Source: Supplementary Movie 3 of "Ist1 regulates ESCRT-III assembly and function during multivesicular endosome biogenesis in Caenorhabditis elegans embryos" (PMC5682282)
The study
The authors use the oocyte-to-embryo transition in C. elegans to study how multivesicular endosomes form and sort membrane proteins for degradation. They deplete individual ESCRT subunits and examine the effects by light and electron microscopy.

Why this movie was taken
It is the depletion counterpart of a movie of untreated GFP::Cav1 animals. Live hermaphrodites expressing GFP-tagged caveolin-1 (Cav1, a membrane protein followed as a trafficking cargo) were depleted of Vps32, a core ESCRT-III subunit; the paper's depletions were by RNAi (dsRNA soaking, then feeding). For live imaging, animals were immobilised with polystyrene beads on an agarose pad. Time-lapse confocal imaging covers oocyte ovulation and early embryogenesis inside the animal. Single greyscale panel; the description names only GFP::Cav1, so brightness is taken to report that protein. In these animals oocytes pass through the spermatheca, where they are fertilised, and develop as embryos in the uterus. Frame interval, total duration and scale are not given; no clock or scale bar is visible in the two frames seen.

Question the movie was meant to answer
When Vps32 is depleted, where is GFP::Cav1 in oocytes and embryos, and how do its distribution and brightness change over time, if at all?

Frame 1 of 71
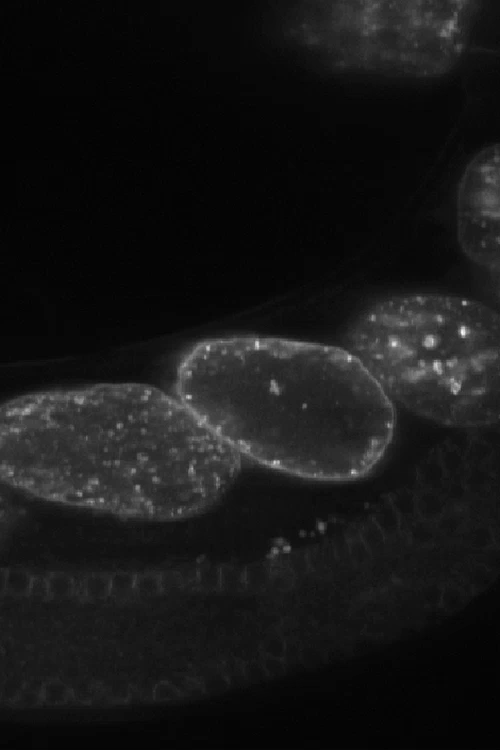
The system is an assembly line running from gonad to uterus. Germ cells in the arm below carry faint GFP::Cav1, mostly along their cell borders, while maturing oocytes load much more of it before ovulation, fertilisation in the spermatheca and development in the uterus. In untreated worms, earlier work shows Cav1 stored in oocyte secretory vesicles (cortical granules), released to the plasma membrane during the meiotic divisions after fertilisation, then rapidly endocytosed and degraded. Degradation requires ESCRT complexes to sort cargo into vesicles budding inside endosomes. Vps32 forms the ESCRT-III filaments that drive this budding, so its depletion tests whether internalised Cav1 still reaches lysosomes and disappears.

Neighbouring cells appear to capture successive stages. The cell on the germline side, probably a just-ovulated, newly fertilised embryo whose trailing end is still out of view, holds Cav1 in many small puncta throughout its cytoplasm. The next has a continuous plasma-membrane outline, bright spots just beneath it and a largely cleared interior, as expected of an embryo that has delivered Cav1 to its surface and may have begun retrieving it. The neighbour beyond, probably an older embryo, has fewer but larger, brighter internal bodies, plausibly endosomes retaining cargo. One frame cannot establish that sequence or show delayed degradation; following each cell will.

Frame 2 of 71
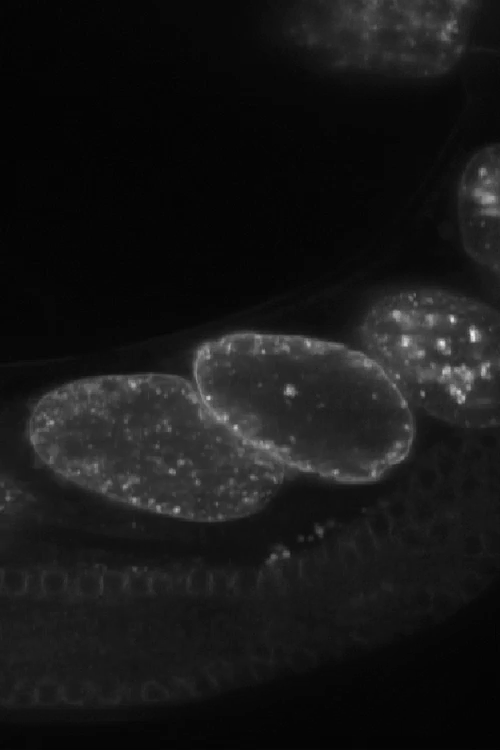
The leftmost cell is probably a newly fertilised embryo being squeezed from the spermatheca into the uterus. Its trailing end, narrowed and out of view before, is now rounded and visible, and the cell has advanced against its neighbour, nudging it forward while the germline arm below stays nearly in place. Spermathecal contraction would explain this, though the spermatheca is unlabelled.

Cav1 in this cell remains mostly in scattered puncta with only a thin surface outline, so wholesale delivery to the plasma membrane has not visibly happened. That fits exocytosis awaiting meiotic progression, after ovulation. The neighbour keeps its continuous membrane outline and spots beneath it, so much Cav1 still sits at or near the surface. The older embryos show more and brighter large bodies, consistent with cargo collecting in endosomes, but a focal shift could also reveal them, so accumulation is not yet established.

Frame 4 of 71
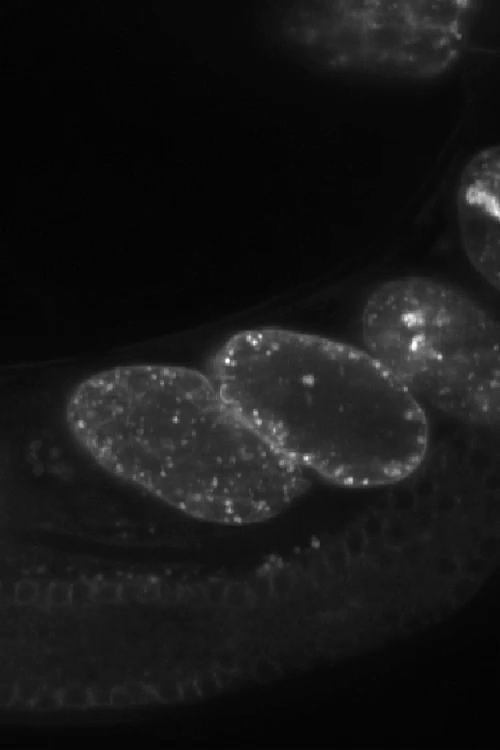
The middle embryo is now probably retrieving Cav1 from its surface. Its continuous plasma-membrane outline has thinned and become patchy over these frames, while the spots just beneath it have become rounder, brighter and more discrete. This is the pattern expected when endocytosis gathers surface cargo into early endosomes that then fuse. Uptake therefore seems to proceed despite Vps32 depletion, which fits ESCRT-III acting later, at budding into the endosome. Most of these endosomes remain cortical and the interior stays largely clear, apart from one persistent central body.

The newest embryo moves further into the uterus and presses against this neighbour. It still keeps Cav1 in scattered puncta with only a thin outline, so its bulk exocytosis has not begun.

In the older embryos, bright bodies persist but regroup into compact clusters. Endosome clustering, cell division or rotation through the focal plane could each explain this, so neither loss nor accumulation of Cav1 can be claimed yet.

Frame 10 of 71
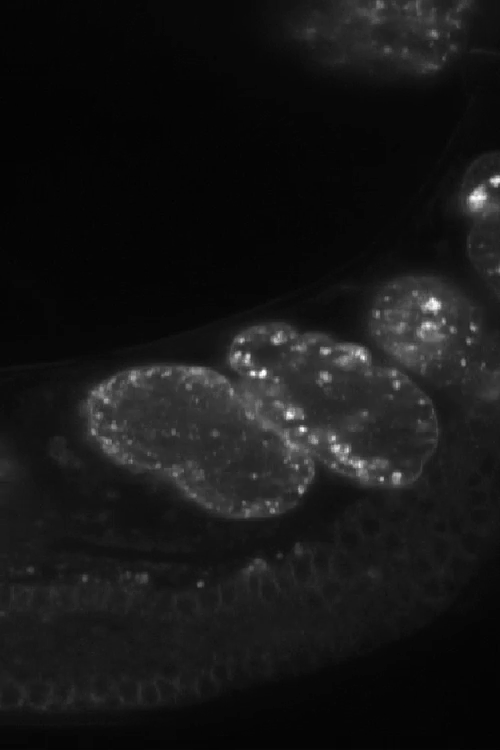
The middle embryo continues to clear Cav1 from its surface into endosomes that are enlarging, probably by fusion. Its outline dims further while the cortical spots become fewer, larger and brighter, some now lying deeper. Uptake and endosome growth therefore proceed without normal Vps32 levels, but continued brightness does not yet prove failed degradation.

Its cortex also begins to contract. Indentations appear near its trailing end around frame 7 and deepen into lobes by frame 10, with smaller ruffles at the other end. This resembles the actomyosin-driven ruffling and pseudocleavage known from one-cell embryos after meiosis, which would time this retrieval near meiotic exit; pressure from neighbours could contribute.

The newest embryo is moving Cav1 outward: scattered internal puncta become sparse and dim while a cortical band fills in. Cortical granules are probably gathering beneath the membrane, perhaps starting to fuse, though no clean continuous outline has formed. Older embryos keep their bright bodies, with no clear loss.

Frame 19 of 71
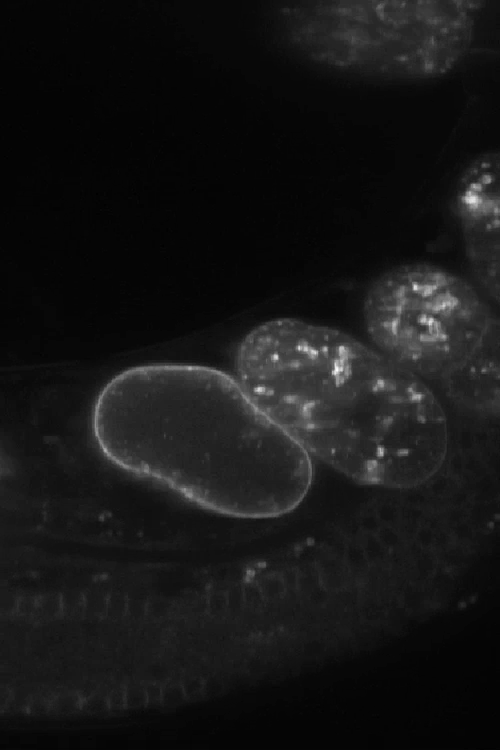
The newest embryo has now released its Cav1 store by cortical granule exocytosis. Its cortical puncta merge into a patchy rim by frame 13 and a continuous plasma-membrane outline by frame 15, while the interior empties. The trailing edge is briefly scalloped at frame 15, perhaps from added membrane or cortical contraction, then smooths. In wild-type embryos this exocytosis accompanies anaphase I, so delivery to the surface apparently tolerates Vps32 depletion.

The middle embryo shifts its Cav1-positive endosomes from the cortex into the deeper cytoplasm, where they gather into bright clusters. A round, Cav1-free area in its trailing half is probably a pronucleus. The ruffles give way to a waist-like furrow that has largely relaxed by frame 19, strengthening the pseudocleavage reading over neighbour pressure. Cytoplasmic flow or microtubule transport could carry the endosomes inward.

The next older embryo is probably already at the two-cell stage: a faint boundary crosses it by frame 19, with many bright, rearranging bodies on its near side and fewer, smaller ones beyond. This persistence suggests slow degradation, because in the untreated companion movie Cav1 fades within the one-cell stage.

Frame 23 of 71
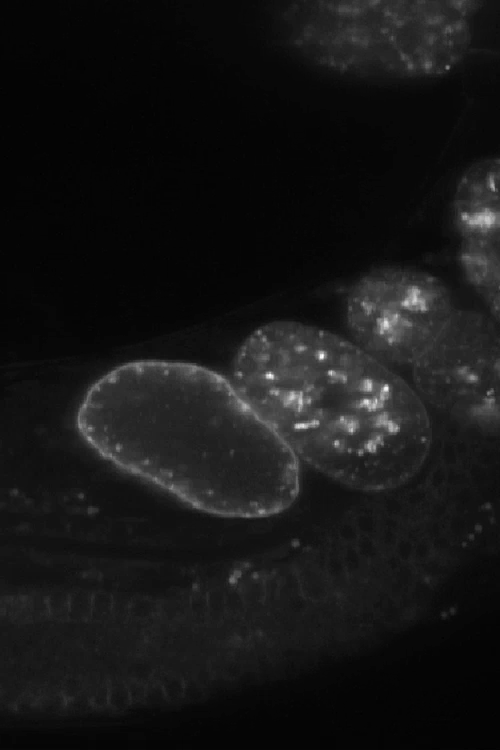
The newest embryo has begun retrieving Cav1 from its surface, repeating its neighbour's sequence. Discrete spots appear just beneath the membrane from about frame 20 and become more numerous and evenly spaced by frame 23, while the outline dims but stays continuous. Because its interior had emptied first, these are more likely new endocytic carriers and early endosomes than unreleased cortical granules. This second example strengthens the view that uptake tolerates Vps32 depletion.

The middle embryo has lost its furrow and is a smooth oval, as expected after pseudocleavage. Its endosomes gather around a central Cav1-poor area, clearest at frame 22, probably the joined pronuclei or an early spindle; dynein-driven transport toward centrosomes could collect them there. In wild type, Cav1 is largely degraded within the one-cell stage, so its bright persistence here favours defective degradation.

The next older embryo is now clearly divided: a thin straight membrane separates a cell full of bright bodies from a dimmer one. The bright cell's bodies form a ring at frame 22, then two compact clusters at frame 23, perhaps around a nucleus and then mitotic centrosomes. The embryo dims in that single step, so a focal shift probably contributes.

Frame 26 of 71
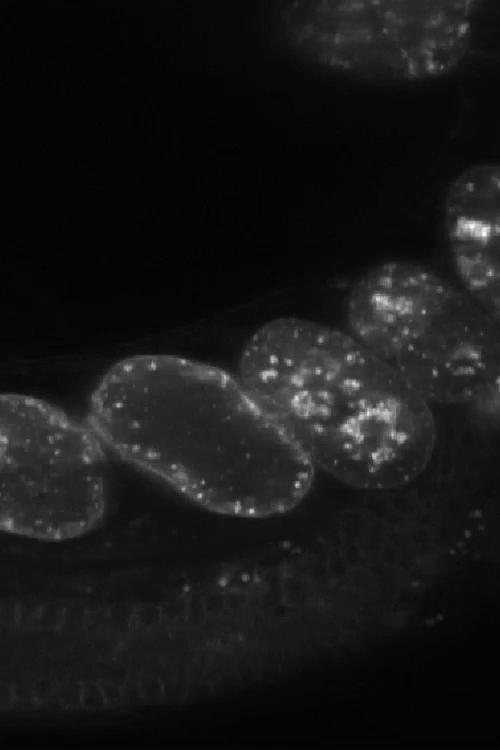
The gonad has delivered another cell to the uterus: a probable newly fertilised embryo slides in at frame 24 and presses against its neighbour by frame 26. It carries Cav1 in scattered puncta with a thin outline, as its predecessor did when first seen, so the line restarts. The two arrivals are at least 23 frames apart, because the predecessor was already in view at frame 1. Wild-type ovulations come roughly every 20 minutes (PMC1978536), so frames may be about a minute apart, though depletion or immobilisation could slow ovulation.

The neighbour keeps internalising Cav1. Its outline becomes fainter and patchier while the cortical endosomes grow larger and brighter, probably by fusion, and its core stays clear.

The embryo beyond resolves its central endosomes into two unequal groups, the larger forming a ring around a Cav1-poor centre by frame 26. Dynein-driven gathering around separating spindle poles would explain this, but no cleavage furrow is visible. Cav1 stays bright, again favouring stalled degradation.

The next older embryo's clusters partly scatter, leaving bodies in both of its sister cells.

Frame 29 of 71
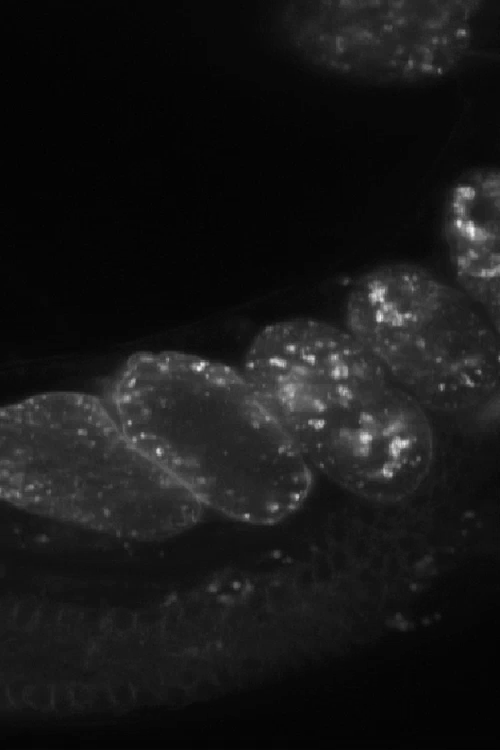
The middle embryo is probably starting its first cleavage while still full of internalised Cav1. Its smooth oval acquires a waist by frames 28 to 29, and its endosomes lie on either side of a dimmer gap. The ring seen at frame 26 breaks into separate clumps, which would fit spindle poles moving apart and dispersing. No membrane yet crosses the gap, so pressure or a focal shift could contribute. Bright Cav1 at this stage strengthens the case that degradation, rather than uptake, has stalled.

The newest embryo slides fully alongside its neighbour, flattening into a broad contact where their two surfaces form one line. It still holds scattered puncta, so bulk exocytosis has not begun. Its neighbour keeps enlarged cortical endosomes around a clear core, and small ruffles appear at its ends, perhaps early cortical contractility, though squeezing could cause them.

In the oldest visible embryo, a bright band becomes a partial ring around a Cav1-free area by frame 29, probably endosomes surrounding a nucleus.

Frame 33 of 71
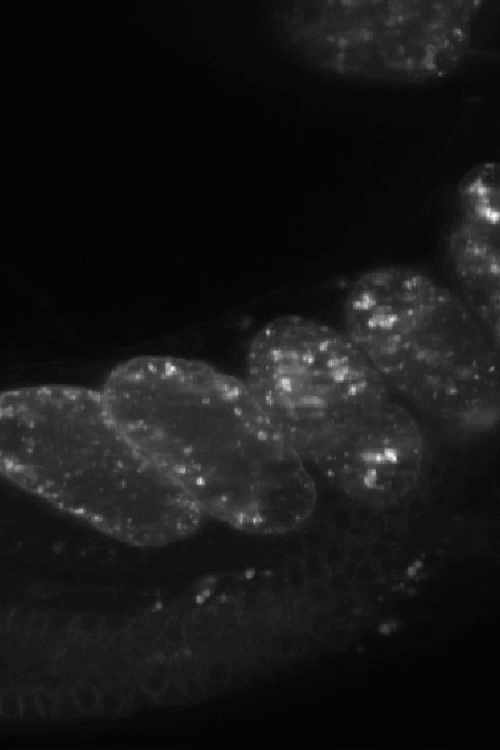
The middle embryo is now dividing unequally, and its undegraded Cav1 is going into both future daughters. Its waist deepens from frame 29 to 33, leaving a larger lobe with endosomes scattered around a hazy centre and a smaller one with a compact cluster. The zone between them empties of bright bodies, strengthening the first-cleavage reading; in normal embryos this makes a larger AB and a smaller P1. No dividing membrane is resolved, so completion is unproven.

The next younger embryo begins cortical contractions like those its neighbour showed. Its far end is pinched into a smooth lobe by frame 33, probably ruffling or early pseudocleavage, although crowding could add to it. Its outline stays faint while endosomes remain bright.

The newest embryo gathers Cav1 at its cortex: puncta line the edge and the border brightens by frame 33, but the border is still beaded and puncta remain inside. Cortical granules are probably collecting beneath the membrane before bulk fusion.

In the next older embryo, one clump separates into two, perhaps around a nucleus or centrosomes, without clear Cav1 loss.

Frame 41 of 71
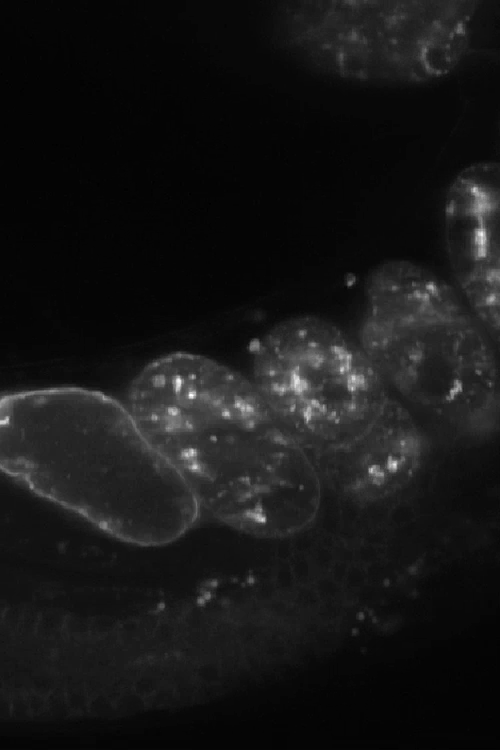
The newest embryo releases its Cav1 store in a burst. Cortical puncta remain through frame 38, but by frame 40 a bright, continuous plasma membrane surrounds a nearly empty interior, about 16 frames after this embryo entered. The predecessor took at least 14 frames from first view, so meiotic timing could set both, and delivery again tolerates Vps32 depletion.

Its neighbour carries internalised Cav1 inward, with cortical endosomes giving way to coarser clusters deeper in the cytoplasm by frames 40 to 41. The Cav1-poor area in its far lobe may contain a pronucleus.

The dividing embryo has probably reached two cells: a faint boundary now separates the lobes. In the larger cell, endosomes ring a Cav1-free centre, probably a re-formed nucleus; the smaller keeps a bright cluster. Cav1 thus persists beyond first cleavage, strengthening the case for stalled degradation.

The next older embryo, already divided, shows a fresh boundary and a round, Cav1-free nucleus by frame 41. It holds fewer bright bodies than before, from slow loss or a changed focal plane.

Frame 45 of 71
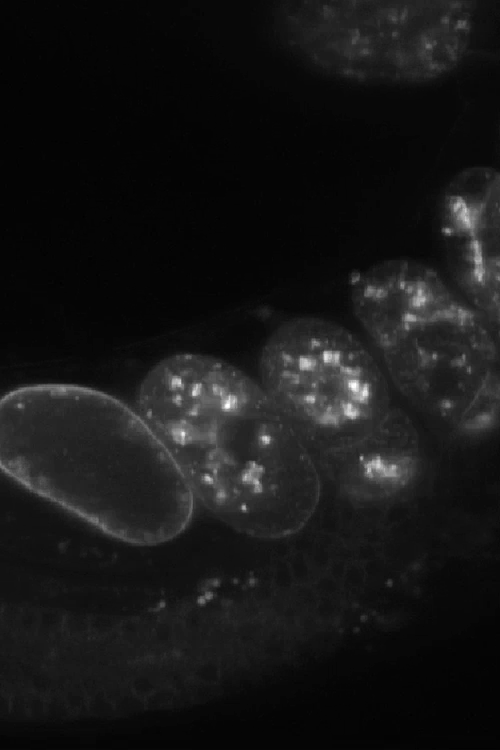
The newest embryo settles into a smooth oval after its cortical granule release. The irregular edges and bright patches at frame 41 even out by frame 43, as expected if delivered membrane spreads and the cortex relaxes; in wild type this exocytosis also supplies eggshell material. Its Cav1 outline becomes more even and holds its brightness, and distinct endocytic spots remain sparse, so retrieval has barely begun.

Its neighbour relaxes its waist and gathers endosomes around a large, round, Cav1-free area that appears near mid-cell at frames 44 to 45. This is probably one pronucleus or the two meeting, repeating its predecessor's sequence. A curved string of endosomes at frame 44 becomes a compact cluster one frame later; rapid clustering along microtubules or movement through the focal plane could explain so brief a change.

In the probable two-cell embryo, the larger cell tightens its endosome ring by frame 43, then reorganises it into coarse clumps, perhaps as centrosomes separate. The smaller cell's cluster fades and returns, which suggests focal movement rather than degradation. Cav1 remains bright in both.

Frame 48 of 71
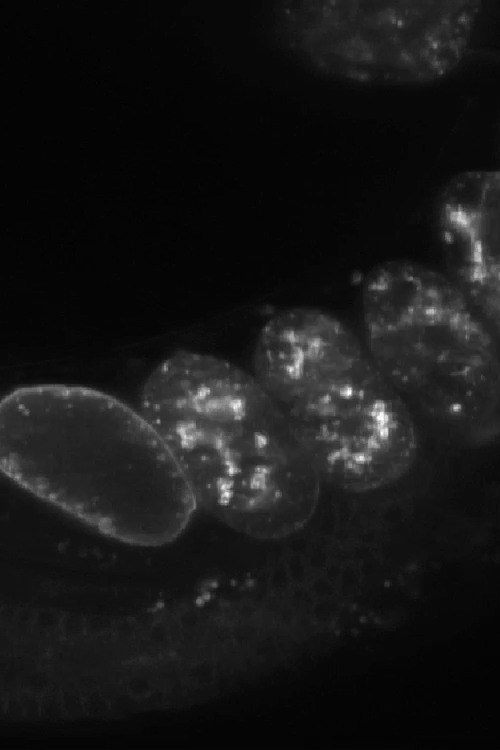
The newest embryo has begun retrieving Cav1 from its surface, the third to follow this sequence. Spots multiply just beneath its membrane by frame 48, most densely along one side, while the outline dims slightly but stays continuous and the interior remains clear. Uptake thus begins several frames after the exocytic burst, again despite Vps32 depletion.

Its neighbour draws internalised Cav1 into coarser clumps and strings. The round clear area loses its distinct edge from frame 46, perhaps because the pronuclei moved or endosomes gathered around them; a focal shift is also possible.

The probable two-cell embryo rearranges abruptly between frames 45 and 46: its whole outline and both endosome masses change in one frame while its neighbours barely move. Rolling or tilting would explain this, perhaps pushed by muscle contraction, but the ring had already broken into clumps, so the larger cell entering division could contribute. Afterwards one cell holds a bright cluster and the other a partial ring, but which is AB or P1 is now uncertain. Both still retain bright Cav1, consistent with stalled degradation.

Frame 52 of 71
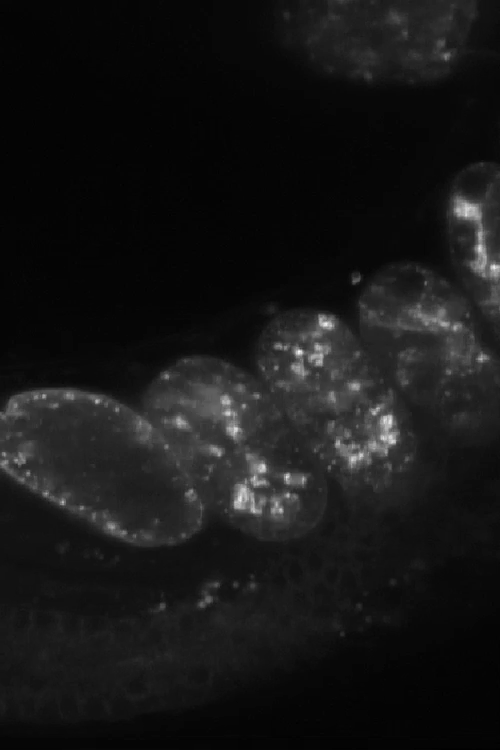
The second-youngest embryo is probably entering first cleavage, with its internalised Cav1 still undegraded. Its smooth oval becomes two lobes by frame 52. Strings of endosomes linking the two halves break up from frame 50, leaving one lobe with scattered bodies beside a hazy centre and the smaller, rounder lobe with a compact bright cluster. The haze may be small vesicles gathered around a spindle pole. Its predecessor showed the same unequal pattern around frame 33, so cargo persistence into division now appears in two embryos. No dividing membrane is resolved, and focal movement could contribute.

The newest embryo keeps retrieving Cav1: its outline dims and turns patchy as cortical endosomes become brighter and more discrete, a few lying deeper.

In the probable two-cell embryo, one cell's cluster splits into smaller clumps, one near the cortex, while the other cell's partial ring becomes more granular. This looks like redistribution, perhaps with cell-cycle changes in microtubules, rather than clear Cav1 loss.

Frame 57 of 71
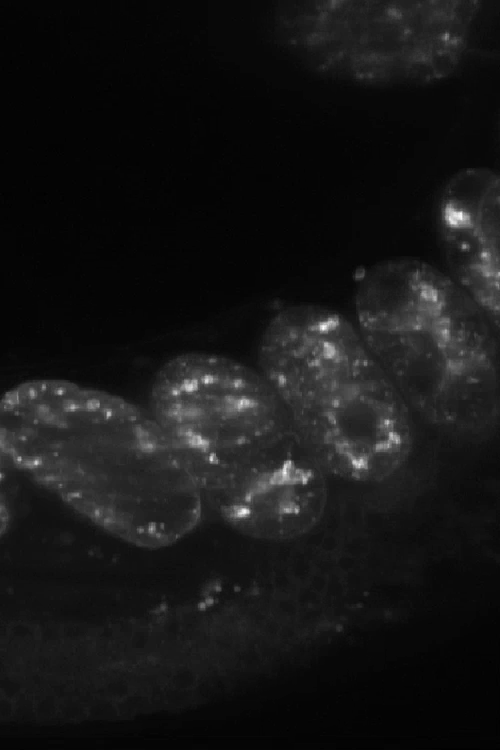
The youngest fully visible embryo is switching from surface retrieval to cortical contraction while keeping the Cav1 it has internalised. Its outline keeps fading as the endosomes beneath it coarsen and some move inward. By frames 56 to 57 its smooth edge becomes wavy and indented, as its two predecessors' did, probably from actomyosin ruffling after meiosis. Another embryo's edge now appears behind it, probably the next arrival, and could add pressure.

In the probable two-cell embryo, endosomes in one cell open into a ring around a round, Cav1-free area. This appears near the cell-cell boundary at frame 54, then enlarges and lies deeper in the cell by frame 57. A nucleus re-forming, swelling and centring after division would explain this, though a focal shift could contribute.

The presumed dividing embryo draws the smaller lobe's clumps into elongated strands, perhaps along microtubules, but its cleavage is still unresolved. The oldest well-seen embryo now has several boundaries, probably at least three cells with Cav1-free nuclei, and still holds Cav1 between them, though dimmer. Cav1 thus persists well past first cleavage, consistent with stalled degradation.

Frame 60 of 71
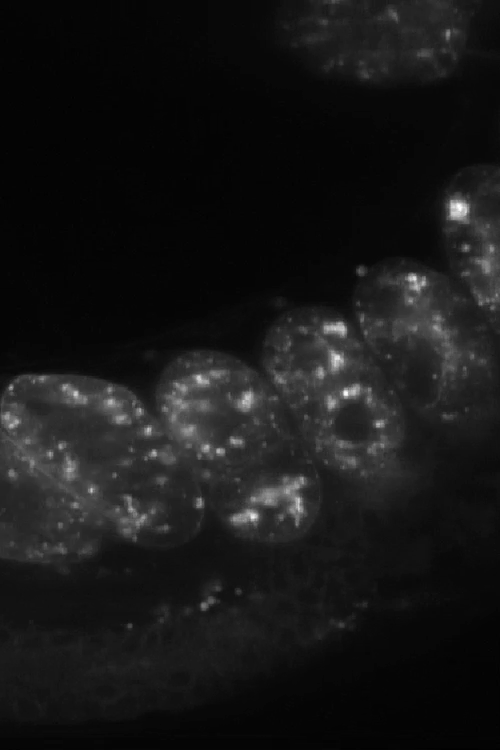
The gonad has delivered another embryo: a probable newly fertilised egg, whose edge was just in view at frame 57, slides in and by frame 60 lies flat against its neighbour, carrying scattered Cav1 puncta, as earlier arrivals did before exocytosis. This arrival came roughly 33 frames after the last. The gap before that was at least 23 frames but its start was not seen, so whether ovulation is slowing is unclear and it is a poor clock for this animal.

The neighbour's internalised Cav1 spreads inward as coarser endosomes, especially around a narrowing that sets off its far lobe. The lobe resembles its predecessors' pseudocleavage stage, but the newcomer's pressure could shape it too.

The presumed dividing embryo has probably reached two cells. Endosomes in its larger lobe open from strings into a loose ring around a dim centre, perhaps a re-forming nucleus, while the smaller lobe keeps its bright cluster. That repeats the pattern of the embryo ahead at frame 41. In that older two-cell embryo, the ring tightens around a sharply outlined, probably interphase nucleus. Cav1 stays bright in both, again consistent with stalled degradation.

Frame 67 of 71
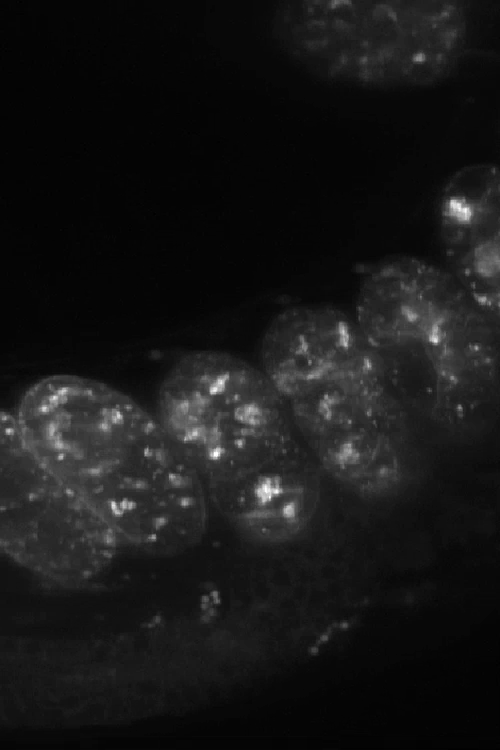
The older, at least two-cell embryo is probably in its next round of division with Cav1 still undegraded. The endosome ring around its sharply outlined nucleus persists through frame 63, loosens by frame 65 and is gone by frame 66, leaving separate clumps in that cell by frame 67. Nuclear envelope breakdown, with endosomes regrouping near spindle poles, would explain this, but the nucleus could also have left the focal plane. The other visible cell becomes notched at frame 65, possibly a cleavage furrow or cortical ruffling, and the notch is shallower by frame 67.

The embryo behind it coarsens its endosomes: the larger cell's loose ring becomes several clumps, and the smaller cell's elongated cluster compacts into two bright bodies.

The embryo at the pseudocleavage stage slides slightly farther into the uterus and relaxes its narrowing into a smoother oval. Cav1 endosomes spread through its formerly clear interior and form an arc around a hazy area near one end by frame 67, perhaps beside a pronucleus or centrosome.

The newest embryo still carries scattered puncta, so bulk exocytosis has not visibly occurred. Bright Cav1 persisting as older cells cycle still favours stalled degradation.

